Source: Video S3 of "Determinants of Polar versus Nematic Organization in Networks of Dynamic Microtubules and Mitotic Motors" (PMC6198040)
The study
The authors mix purified motor proteins with tubulin in a flow chamber, start microtubule growth by warming, and film how the mixture is arranged over time. They vary protein concentrations and microtubule growth. There are no cells in the movie.

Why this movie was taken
It is one condition in a series that varies tubulin and motor concentrations. Human kinesin-5 KIF11, a motor that crosslinks microtubules and walks towards their plus-ends, is tagged with mGFP (green, 82 nM). Microtubules contain fluorescently labelled pig brain tubulin (magenta, 7.5 µM tubulin). Strong overlap of the two colours looks white. mCherry-CAMSAP3-C (500 nM), a fragment that promotes microtubule formation and stabilises minus-ends, is present but is not listed as a displayed colour. Single panel, spinning disc confocal, 20x objective, 33°C. The printed clock (min:s) runs from 04:00 to 56:00; 40 frames, about 80 s apart if evenly spaced. Scale bar 100 µm.

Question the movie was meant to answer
How are microtubules and KIF11 distributed in the chamber over time at this tubulin and motor concentration?

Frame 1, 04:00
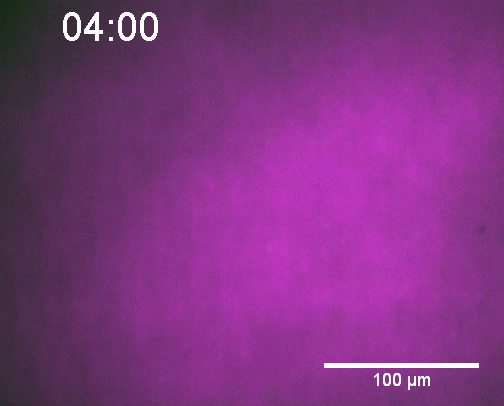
This is a stripped-down spindle chemistry with only a few working parts. Warmed tubulin polymerises into microtubules, CAMSAP3-C promotes their formation and stabilises their minus-ends, and KIF11 links them. KIF11 is a tetramer with a pair of motor domains at each end, so it can hold two microtubules and walk towards the plus-ends of both. It slides antiparallel pairs apart, while parallel pairs stay together with little net sliding. In the mitotic spindle, this outward sliding helps separate the poles.

With no centrosomes or chromosomes to guide it, any order must come from motor activity, microtubule growth and crowding. Motors that reach plus-ends before the filaments grow too long could gather them into polar asters. Longer, denser filaments could instead align into bundles of mixed polarity. The experiment asks which arrangement this tubulin and motor concentration favours.

At 04:00 the mixture has no visible order. Labelled tubulin forms a smooth haze without resolvable filaments, bundles or foci, and KIF11 is not concentrated anywhere. The broad brightness gradient is probably uneven illumination. Tubulin may still be mostly soluble, or short, randomly oriented microtubules may already exist, too fine and crowded to resolve at 20x.

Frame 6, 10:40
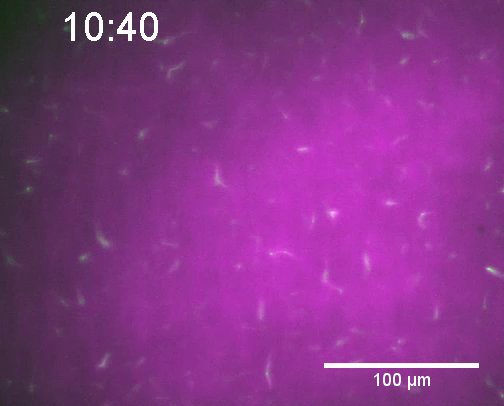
Microtubules are now forming and KIF11 is gathering them into small, separate bundles. A few faint specks appear by 05:20, become numerous by 08:00, and by 10:40 many are streaks roughly 5–20 µm long in which motor and tubulin signals coincide. Structures this bright at 20x are probably several crosslinked microtubules rather than single filaments. Continued nucleation and growth, helped by CAMSAP3-C, would bring filaments within reach of the motor, and each crosslink would favour further binding nearby.

Some bundles are bent or V-shaped, suggesting end-to-end or angled joining, though buckling could look similar. A few have one brighter end, as plus-end accumulation of KIF11 would produce, but a thicker or tilted bundle would also fit. They point in all directions and do not stay in place between frames, so they are probably drifting freely, not yet linked into a network. The persistent haze suggests that much tubulin remains soluble or in unresolved filaments.

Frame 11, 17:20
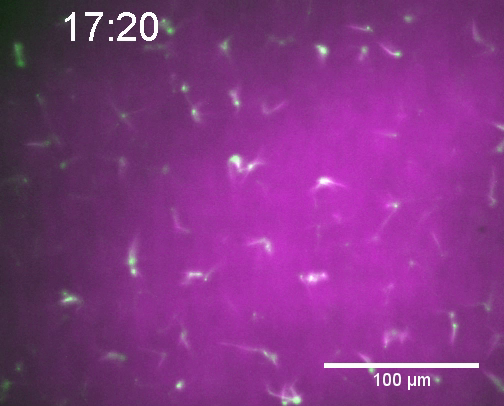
KIF11 is now sorting many of the bundles by polarity, gathering one set of filament ends into motor-rich foci. Through 13:20 most structures are still short streaks in which motor and tubulin largely coincide. From 14:40 compact KIF11 spots stand out, and by 17:20 many sit at a bundle's end or bend, with tubulin-rich tails trailing away. Some are comet-like, while others have two or more tails splayed from one focus, like small, incomplete asters.

This separation of motor from tubulin favours plus-end accumulation over the earlier alternative of thick or tilted bundles. Kinesin-5 is known to dwell at plus-ends, so motors arriving there could hold several plus-ends together, probably leaving CAMSAP3-C-stabilised minus-ends outermost. Filament polarity is not visible here, however.

Some clusters contain two or more neighbouring foci, which suggests that small asters meet and crosslink, but drift between frames prevents following individual mergers. The clusters remain separate, with no continuous network.

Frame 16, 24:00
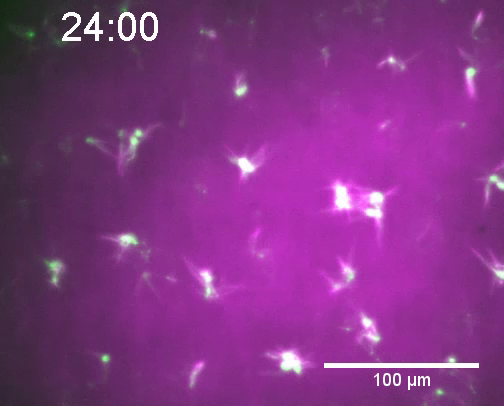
KIF11 is now drawing neighbouring small asters together, so the system coarsens into fewer, larger clusters. By 24:00 there are roughly half as many structures as at 17:20, and the largest hold several motor-rich foci with tubulin-rich arms splaying outward. Near the centre, bundles linked in a chain at 20:00 give way to two dense clusters by 21:20, which sit closer together and are bridged by microtubules at 24:00. At the lower edge, separate foci joined by strands at 20:00 compact into one mass by 22:40.

If plus-ends are innermost, the arms of neighbouring asters overlap antiparallel at their minus-ends. KIF11 walking towards both plus-ends would then pull the two centres together, the same sliding that pushes minus-ends outward in a spindle. Drift probably supplies the encounters and could also carry small clusters out of focus, so not every loss is a fusion. Brighter clusters suggest continued microtubule growth and motor recruitment, alongside merging. There is still no field-wide network.

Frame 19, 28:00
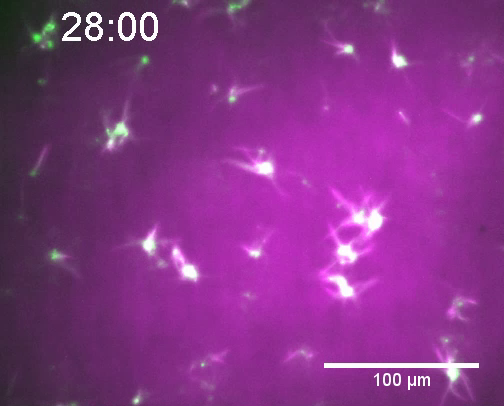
KIF11 is now pulling several asters into one linked cluster, probably by walking inward along their shared arms. The two dense central foci close from roughly 23 to 11 µm apart, mostly by 25:20, then slow without fully fusing. Their tightly packed filaments probably resist further sliding.

By 25:20 long microtubule arms connect this pair to a third aster, and the gap shrinks from about 47 to 26 µm by 28:00. A fourth aster moves in behind and its arms meet the third's, leaving a chain of foci. Shortening along visible bridges supports the antiparallel-sliding idea, although about 5 µm/min is brisk for kinesin-5, so drift may contribute. Two asters to the left of the centre also converge, and the double focus of one compacts into a single mass.

The bright lower-edge cluster dims after 25:20 with no partner nearby, so it probably left the focal plane. Elsewhere small asters remain isolated, so contraction is still local.

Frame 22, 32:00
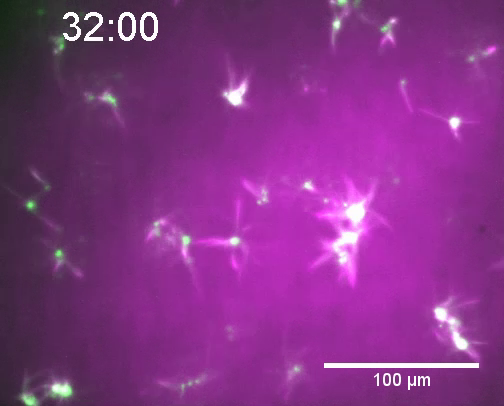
KIF11 is now compacting the central chain into one mass and repeating the process elsewhere. The upper pair, which I described as stalled, fused after all: by 30:40 it is one round focus with arms fanning outward, so crowding only delayed it. The third aster moves from about 28 to 20 µm from that focus by 29:20, then closes only to about 17 µm by 32:00. The fourth also draws in, and free arms now project mostly from the outside of the cluster, as expected if motors hold plus-ends centrally.

Near the lower right, two asters shorten their spacing from about 42 to 23 µm, with small foci and microtubules bridging them by 30:40. Convergence at a second site supports pulling through shared arms over chance drift. Left of centre, a small aster now reaches a neighbouring pair through a long, straight bundle, perhaps the next link to contract. That pair dims, probably by leaving focus. Many asters remain unlinked.

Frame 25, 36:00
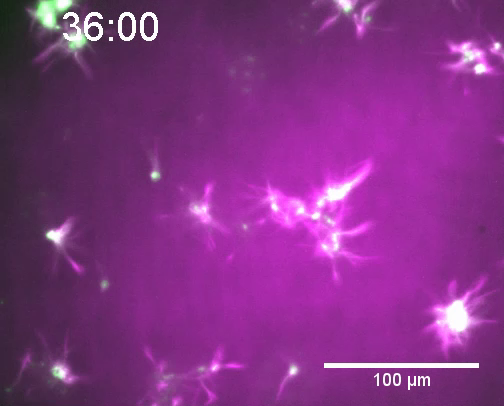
KIF11 goes on pairing neighbouring foci up to 34:40, but the sudden rearrangement at 36:00 is mostly a change of viewing depth, so it is not evidence of new joining. Through 34:40 the central cluster slips out of focus, its cores dimming and breaking into small spots. Eighty seconds later a compact, very bright aster above the centre has become a faint ring of blurred spots, and other large asters appear fully formed at the field margins. Refocusing explains such simultaneous changes better than rapid assembly, and shows that asters occupy different depths. The branched central chain and the dense lower-right core seen at 36:00 may therefore have existed before. That core, rich in KIF11 with arms radiating all round, still has the geometry expected if plus-ends are gathered centrally.

Before the jump, two foci near the left edge that look connected by a thin arm at 32:00 close from about 15 to 5 µm by 34:40. The lower-right pair closes from about 25 to 17 µm. Left of centre, the bridged asters stay about 30 µm apart, so that link did not contract as I suggested; too little antiparallel overlap is one possible reason.

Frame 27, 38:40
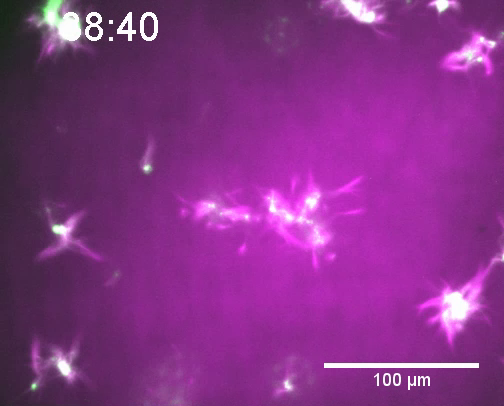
KIF11 is contracting the central chain while its arms capture another aster. The leftmost and upper-right foci move from about 44 to 26 µm apart, and the gap between the upper and lower right-hand masses shrinks from roughly 34 to 25 µm. Several foci still stay distinct, so sliding shortens the chain faster than it merges the motor-rich centres. A small focus between this cluster and the aster to its left becomes joined to that aster's arm by 37:20, and by 38:40 forms part of a short row almost bridging the remaining gap.

Near the lower left, a small focus also nears an aster, from about 35 to 24 µm, their tubulin-rich tails meeting at an angle. A lone comet nearer the centre changes little, consistent with contraction needing shared microtubules. The dense lower-right aster now links through a long arm to structures at the field edge, giving KIF11 a new bridge to pull on. The bottom branched cluster breaks into a regular array of faint blurred spots by 37:20, so it leaves focus and its loss is not disassembly.

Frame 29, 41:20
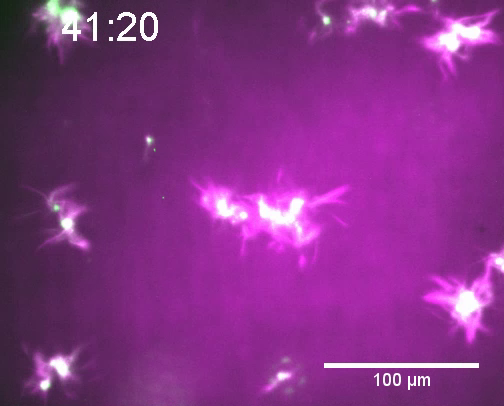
KIF11 is now reeling the left-hand aster into the central chain, through the row of small foci captured earlier. The spacing between that aster's main focus and the nearest central focus falls steadily from about 39 to 27 µm, and a nearly continuous microtubule mesh joins them. Several overlaps in series could each shorten and add up, which would help explain closure faster than a single kinesin-5-driven pair should manage. Within the chain, the lower mass is also drawn toward the upper foci, while the upper two foci close only slightly.

At the lower left, the small focus whose tails met a neighbour's continues inward, from about 24 to 15 µm, so that contact became a working link. The dense lower-right aster and its edge partner also approach. By contrast, the lone comet appears reversed end-for-end by 41:20, as an untethered structure could be, unless another has replaced it. Greater brightness in several foci may reflect compaction, focus or both.

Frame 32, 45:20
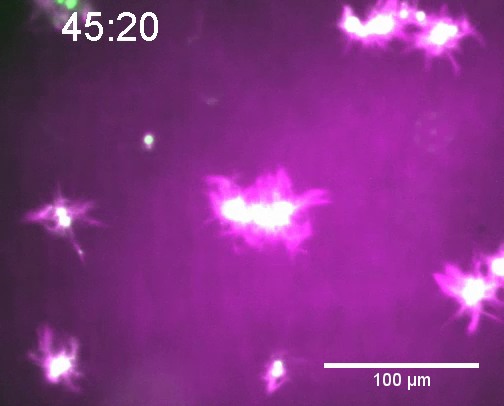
KIF11 is now turning linked asters into compact masses throughout the field, and the former left-hand aster is becoming part of the central cluster. The centres of the two halves draw from roughly 37 to 26 µm apart by 44:00. By 45:20 the gap is filled by one broad KIF11-rich core, and the outermost motor-rich foci have closed from about 50 to 40 µm. The tubulin-rich arms remain outside it, as expected if plus-ends are gathered within. The elongated core, about 50 µm long, shows that compaction along the chain is still unfinished.

At the lower left, the two foci merge by about 44:00, completing the approach noted earlier. Within the aster at the left edge, two foci close from about 13 to 7 µm, although a small focus stays out on a long tail. The lower-right aster and its edge partner draw from about 33 to 22 µm apart, with curved bundles between them that might be buckling under compression. The upper-right asters also converge. The lone comet does not join a cluster; its loss of a visible tail could reflect compaction or tilting.

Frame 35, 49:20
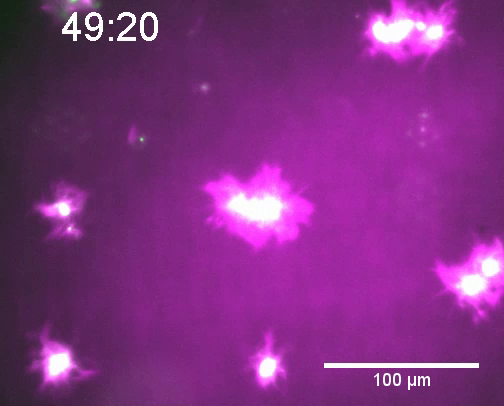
KIF11 is still contracting each linked cluster, but the separate clusters have no visible bridges between them, so they shrink as islands. In the central cluster, the motor-rich core shortens from roughly 49 to 36 µm and its long side arm gives way to a fuller microtubule fringe, though saturation could hide foci that remain distinct inside. The upper-right chain draws in faster, its outer foci closing from about 58 to 35 µm. The lower-right pair closes from about 23 to 17 µm, with both foci still distinct.

The left-edge aster gives the clearest case of reeling in: its two central foci merge by 46:40, and the small focus on the long tail then moves steadily inward, from about 25 to 13 µm overall, as sliding along a shared arm would produce. The small bottom aster gains a long bundle at 46:40, which shortens as its core enlarges, probably capture and incorporation. The lone comet shows a tail again, so tilting explains its earlier disappearance better than compaction.

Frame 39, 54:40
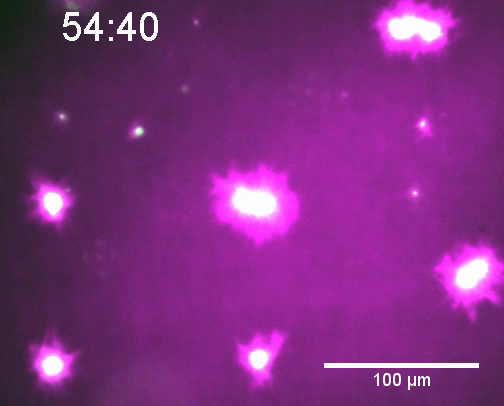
KIF11 is finishing contraction within each island, turning irregular linked asters into rounder ones with motor-rich cores and short microtubule fringes. The left-edge aster shows the last step: its satellite focus moves from about 13 to 9 µm away by 52:00, is a bulge on the core by 53:20 and is absorbed by 54:40. The lower-right foci fuse into one elongated core by 53:20, and the upper-right foci close from about 34 to 17 µm, still two lobes. The central core shortens only from about 34 to 29 µm, probably because dense packing resists sliding and little antiparallel overlap remains.

The islands stay tens of micrometres apart, beyond the reach of their visible arms, so KIF11 has nothing to pull between them. The bottom aster extends a new arm by 52:00, perhaps captured microtubules. The small foci that appear are probably drifting into focus, since faint multi-spot blurs preceded several, so they need not be newly nucleated.

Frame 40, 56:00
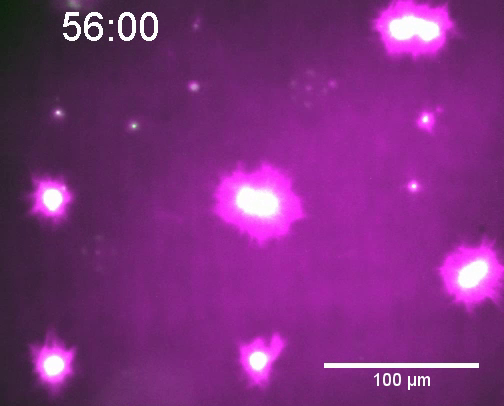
KIF11 is still slowly tightening isolated polar asters when the movie ends. In this last step the central core shortens from about 30 to 29 µm, the upper-right double core from 36 to 34 µm and the lower-right core from 24 to 23 µm. Their widths hardly change, and the microtubule fringes also shorten along the long axis. So the cores are rounding up rather than merely dimming, at a pace close to that of the preceding minutes. Dense crosslinking probably makes this slow. A faint speck remains in the left-edge aster's fringe, about 5 µm from the core centre, without measurable approach.

A small motor-rich comet loses brightness and its tail while another focus brightens, probably through drift or tilting. The ring of faint spots above the central aster has the regular pattern of one out-of-focus structure, so it need not mean several new foci.

At this tubulin and motor concentration, KIF11 has produced motor-rich centres with microtubule fringes instead of aligned bundles. That fits motors gathering plus-ends, although polarity was never visible. Without visible bridges, contraction stays within each aster.

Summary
Warmed tubulin polymerises, CAMSAP3-C promotes and stabilises filaments, and KIF11 crosslinks them while walking towards plus-ends. The mixture shows no visible order at 04:00. By 10:40 short streaks have formed in which KIF11 and tubulin coincide. By 17:20 KIF11 marks compact foci with tubulin-rich tails, probably gathered plus-ends.

From about 20:00 small asters meet, presumably by drift, and where their arms overlap KIF11 probably slides them inward. The number of separate structures roughly halves between 17:20 and 24:00. Linked foci then converge: the upper central pair fuses by 30:40, the central cluster draws in its left-hand neighbour between 38:40 and 45:20, and the left-edge aster absorbs its satellite by 54:40. Some bridges did not contract. A change of viewing depth between 34:40 and 36:00 breaks the record, so the large asters first seen at 36:00 have no visible history.

By 56:00 motor-rich cores with short microtubule fringes stand more than 100 µm apart, centre to centre. Without visible bridges between them, contraction stays local, leaving separate asters instead of one contracted network. The cores are still slowly shortening when the movie ends.

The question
At 7.5 µM tubulin and 82 nM KIF11, the initially uniform mixture resolves into separate asters, with KIF11 concentrated centrally and microtubules radiating outward. The sequence runs from haze (04:00) through many small foci (24:00) and linked clusters (36:00, 45:20) to six large asters and a few small foci (56:00). Long-range aligned bundles and a field-wide network never appear.

The movie answers the question clearly for this plane of the field. In the same study's high-tubulin movie, broad curving bundles fill the field instead, and in another condition bundles join into a field-wide mesh by 14:40. A later study likewise reports that KIF11 forms asters at lower tubulin, where slower growth lets it reach and gather plus-ends, and extensile bundles at higher tubulin (PMC9388136). Here filament polarity is not visible, bright cores saturate, asters at other depths are missed, and the remaining haze could be soluble tubulin or unresolved filaments.

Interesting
1. Linked foci approach at roughly 3–5 µm/min, faster than the about 30 nm/s (1.8 µm/min) per motor pair reported for kinesin-5 sliding (PMC9388136). Sliding by both motor ends, or several overlaps shortening in series, could add up. Moderately sure of the rate, unsure of the cause, because drift contributes. Test: photobleach marks on arms, track tracer beads to subtract flow, and compare chains of different lengths.

2. Large cores round up slowly: over the last 5 minutes the central core shortens at about 1 µm/min while its width stays nearly constant, whereas small satellites are absorbed. Dense crosslinking or dwindling antiparallel overlap may set this pace. Fairly sure of the shape change, unsure of the cause or of the final shape. Test: film longer at lower exposure, label mCherry-CAMSAP3-C to map minus-ends, and vary KIF11 or ATP.

3. Small foci look motor-dominated at 24:00, but several at 56:00 look richer in tubulin, and the KIF11 haze fades proportionally more than the tubulin haze (roughly a quarter against a tenth). Large asters may have depleted free KIF11, or microtubules kept growing. Low confidence, since bleaching, uneven illumination and focus could mimic this. Test: flat-field and bleach-corrected intensity ratios, FRAP of KIF11, and late addition of motor.

